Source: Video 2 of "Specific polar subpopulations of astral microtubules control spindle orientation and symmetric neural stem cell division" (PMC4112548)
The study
The authors use live imaging and immunofluorescence of embryonic mouse forebrain to study spindle orientation in progenitors whose divisions are proliferative or neurogenic. Neurogenic progenitors are identified by EGFP driven by the Tis21 promoter (Tis21::GFP).

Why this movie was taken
It is the example of a neurogenic (Tis21::GFP-positive) apical progenitor, a stem cell type that divides at the ventricular (apical) surface; companion movies show a proliferating apical progenitor and a neurogenic basal progenitor. The tissue is an untreated organotypic slice, a coronal section of dorsolateral telencephalon from an E14.5 Tis21::GFP mouse, imaged by confocal or two-photon microscopy. The single grey panel shows DNA, stained with the vital dye Hoechst 33342; the chromosome plate is used as a readout of spindle orientation. EGFP does not appear as a separate channel in the frames seen. Seven frames, 3 min apart, 18 min in total. No clock, scale bar or labels are printed.

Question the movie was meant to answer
How does the orientation of the chromosome plate behave over time in a neurogenic apical progenitor in mitosis?

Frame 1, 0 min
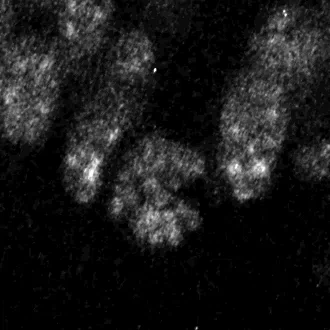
The dorsal telencephalon's ventricular zone is a pseudostratified epithelium whose stem cells, the apical progenitors, span from the ventricle toward the pial side. Their nuclei migrate with the cell cycle and come down to the apical surface for mitosis, where the cell rounds up. Hoechst shows only DNA here: elongated, radially aligned interphase nuclei, some with bright spots that are probably chromocentres of packed heterochromatin, border a nearly DNA-free space that is most likely the ventricular lumen.

The spindle pulls chromosomes into a plate perpendicular to its axis, so the plate stands in for the unseen spindle. From other work, a plate perpendicular to the ventricular surface predicts a cleavage that can share the small apical membrane between daughters, while a tilt can deprive one of it. The movie asks whether this neurogenic progenitor's plate holds its angle or rotates before anaphase.

At the start, the progenitor has brought its DNA to the ventricular border but has not aligned it. The chromatin forms a broad, clumpy, partly ring-like mass, indented on one side and brightest apically, which fits prometaphase, although late prophase or an overlapping neighbouring nucleus could contribute. With no plate, spindle orientation cannot yet be read.

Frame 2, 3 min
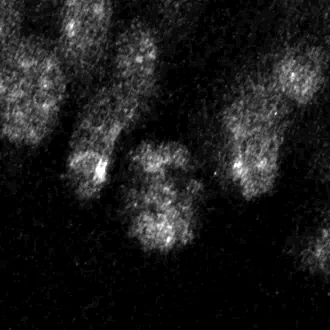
The progenitor is still gathering its chromosomes and has not yet formed a plate. Over three minutes its DNA has drawn in from the sides: the broad shoulder and side clump have given way to a narrower, still clumpy column. A small basal group is now set apart from the larger, brighter apical mass by a dim zone with thin chromatin still crossing it.

This fits prometaphase, when microtubules capture kinetochores and motors pull chromosomes toward the spindle's middle, leaving some groups temporarily behind. The split is unlikely to be anaphase, because no plate came before it and the two masses are unequal and ragged. The basal group could also belong to a neighbouring nucleus, since nearby nuclei also changed outline, suggesting a slight shift in the optical section.

The long apical-basal extent of the DNA is not yet a plate angle, so spindle orientation remains unreadable.

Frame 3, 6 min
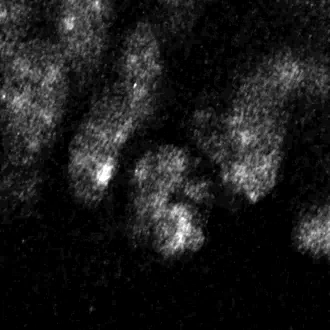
The progenitor is still gathering its chromosomes, and the chromatin as a whole has begun to tilt. It keeps the same length, but its long axis has swung by about 11° in three minutes, with its apical end moving away from the long axis of the neighbouring nuclei, while the nearest of these hardly turned. This probably means the spindle is turning while chromosomes are still congressing, since motors and growing microtubules carry the chromosomes with it.

The apical DNA has become more compact and brighter, forming a ragged, curved band. This still fits prometaphase: the mass is about half as wide as it is long, too thick and irregular for a finished plate seen edge-on, so the tilt is only a rough guide to spindle orientation.

The basal group has not moved away. The dim zone that set it apart is now bridged by chromatin along one flank, while a small clump sits apart on the other. This further weakens an anaphase reading, since separating sister sets would move steadily apart. Another nearby nucleus changed outline, so a shifted optical section may contribute.

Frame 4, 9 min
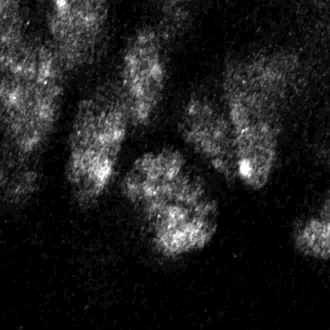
The progenitor's chromatin has swung further in the same direction, so its spindle is probably rotating. The long axis of the mass has turned another 11° or so, about 22° since 3 min, and its length has hardly changed. The nucleus beside it turned by only about 2°, so turning of the whole tissue does not explain the swing. From other work, astral microtubules pulled by cortical dynein hold and turn the spindle (PMC8566538); neither is visible here.

The curved band has gone, and the DNA is now one broad, granular body, brightest near the ventricular edge. The basal gap has filled and the side clump has merged, as expected when the last chromosomes join the others. Total DNA signal in the section has risen by about a quarter, so this is more than spreading of the same chromatin: the plate is probably turning partly face-on or coming more fully into focus. The cell could therefore be in late prometaphase or already in metaphase with a tilted plate.

The basal part lacks the bright chromocentre-like spots of neighbouring interphase nuclei, which favours one mitotic body over an overlapping neighbour. A neighbour on the far side changed outline, so a focal shift may add to the change.

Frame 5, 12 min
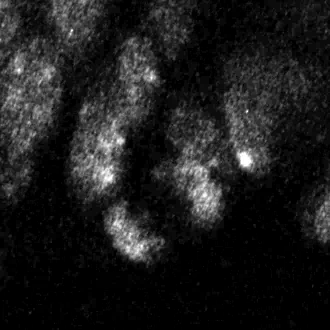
The progenitor has very probably entered anaphase, with its spindle pulling the sister chromatids apart. The single mass of 9 min has been replaced by two compact bright bands with an almost DNA-free space between them. Their midpoint lies almost where the centre of the earlier mass was, its old site is nearly empty, and together they carry most of its DNA signal, as expected if it split in two. They are already separated by more than three quarters of its former length. The deeper band merges with dimmer DNA from a neighbouring nucleus that was visible beside the cell at 9 min.

The line joining the sets implies a plate tilted by about 33°, and the bands themselves lie near that angle. This continues the swing from about 4° at 3 min to 26° at 9 min, so the spindle probably turned by some 30° before separation. Its axis is oblique, roughly 35-50° to the ventricular surface depending on how this unlabelled surface is drawn. From other work, most apical progenitors divide with the spindle nearly parallel to the surface (PMC8566538).

Neighbouring nuclei match their 9 min appearance as well as in earlier intervals, which argues against a focal jump to two separate cells.

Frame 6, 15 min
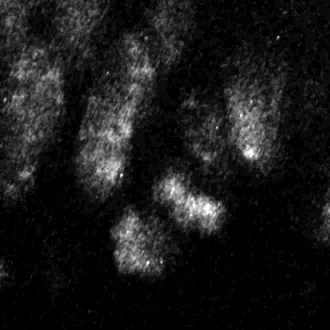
The progenitor has passed the end of chromosome separation and its two sets are now drawing closer, which suggests that anaphase has given way to telophase. The distance between their centres has shrunk by nearly a fifth since 12 min. Other dividing apical progenitors in slices from this study also bring their sister sets closer soon after separating, so this does not count against sisters; it probably reflects spindle disassembly and the rounding of the two new cells.

The sets have also splayed. The deeper one, a compact two-lobed bar, has turned further from the neighbouring nuclei's long axes, while the apical one has turned toward them by about as much or slightly less. Each now lies about 20° off the perpendicular to the line joining them, in opposite directions, so they form a V whose open side faces the ventricle. The joining line itself has barely turned. This is paired movement of sister sets, not rotation of a plate.

The deeper bar is now clear of the dim basal DNA, which supports that DNA belonging to a neighbouring interphase nucleus. The apical set has become broader and dimmer with nearly the same total signal, as expected if its chromatin is starting to loosen, although the section may also cut it more face-on.

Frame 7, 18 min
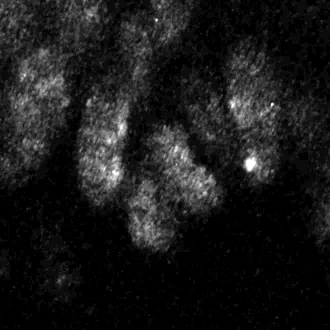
The progenitor has most likely reached late telophase, with both daughters rebuilding interphase nuclei. The deeper bar has swollen by about a third in area while its total DNA signal stays nearly the same, so its chromatin has loosened instead of leaving the section. The apical set has dimmed too, partly perhaps by slipping out of focus, since its total signal fell by about a fifth. Neighbouring nuclei stay bright, so bleaching is unlikely. Phosphatases reversing mitotic phosphorylation and release of condensin would loosen chromatin this way as nuclear envelopes reform.

Both young nuclei have also moved basally together, by more than a quarter of the former plate length, while neighbouring interphase nuclei did not follow. This may be the start of their return from the ventricle; in other work, tissue compressed by the rounded mother recoils and helps push daughter nuclei basally (PMC5931692).

The sets have moved closer still. The deeper one has turned back by about half of its 15 min swing, and the line joining them has become steeper, so one daughter nucleus now lies more clearly above the other. This is probably daughter nuclei settling, not spindle rotation. Cytokinesis and the inheritance of apical membrane remain unseen without a membrane marker.

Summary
In the ventricular zone, apical progenitors bring their nuclei to the ventricle for mitosis, and the spindle axis sets how the daughters share apical and basal parts of the cell. Hoechst shows only the chromosomes, so the spindle is inferred. From 0 to 9 min, the progenitor held condensed but irregular chromatin at the ventricular border. It narrowed from a broad, ring-like mass to an uneven column, which then tilted steadily while keeping its length, ending as a broad, granular body that fits late prometaphase or a plate seen partly face-on. Anaphase very probably began between 9 and 12 min: two compact sets appeared on opposite sides of the earlier mass, whose site emptied, and together carried most of its DNA signal. By 15 min the sets had begun to draw closer and had splayed into a V open toward the ventricle. By 18 min the deeper set had swollen without losing DNA signal, the apical set had dimmed, and both had moved basally, consistent with telophase. Optical sections and the lack of a membrane marker leave the exact moment of metaphase, and cytokinesis, unseen.

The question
The plate did not hold its angle. The long axis of the chromatin turned from about 4° at 3 min to 15° at 6 min and 26° at 9 min, always in the same direction, and the separation at 12 min implies a plate at about 33°. The nearest neighbouring nucleus turned by only about 2° from 3 to 9 min, so the spindle in this neurogenic progenitor probably rotated by some 30° before anaphase and then divided obliquely. The mass was thick and never a tight edge-on plate, so part of the swing could be chromosome congression or a changed section, and the angles are approximate. Later turning of the sets belongs to telophase. One cell sampled every 3 min cannot show whether this is typical of neurogenic divisions.

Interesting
1. Both chromatin sets shifted basally between 15 and 18 min by more than a quarter of the plate length, while nearby interphase nuclei did not move with them. Daughter nuclei may be leaving the ventricle promptly, perhaps helped by elastic recoil of the surrounding tissue, which assists early basal movement in other work (PMC5931692). Confidence is moderate for the movement and low for its cause. Longer volume imaging with a membrane marker, with and without myosin inhibition, would test this.

2. At 15 min the sister sets splayed by about 20° each in opposite directions, with their basal ends closer together. A progenitor in a companion movie (DMSO control) splayed similarly, so this may be common in apical divisions, for example if the cleavage furrow draws the basal sides together first. Confidence is moderate for the splay and low for the cause. Imaging chromosomes with a furrow marker would decide.

3. The oblique separation placed one set deeper, and the pair steepened further by 18 min, so one daughter might inherit less apical membrane. Late turning is known in epidermis, where oblique divisions are reoriented during telophase (PMC6959978). Confidence is moderate for the tilt and low for its consequence. ZO-1 or cadherin imaging through cytokinesis, followed by tracking of daughter fate, would test it.

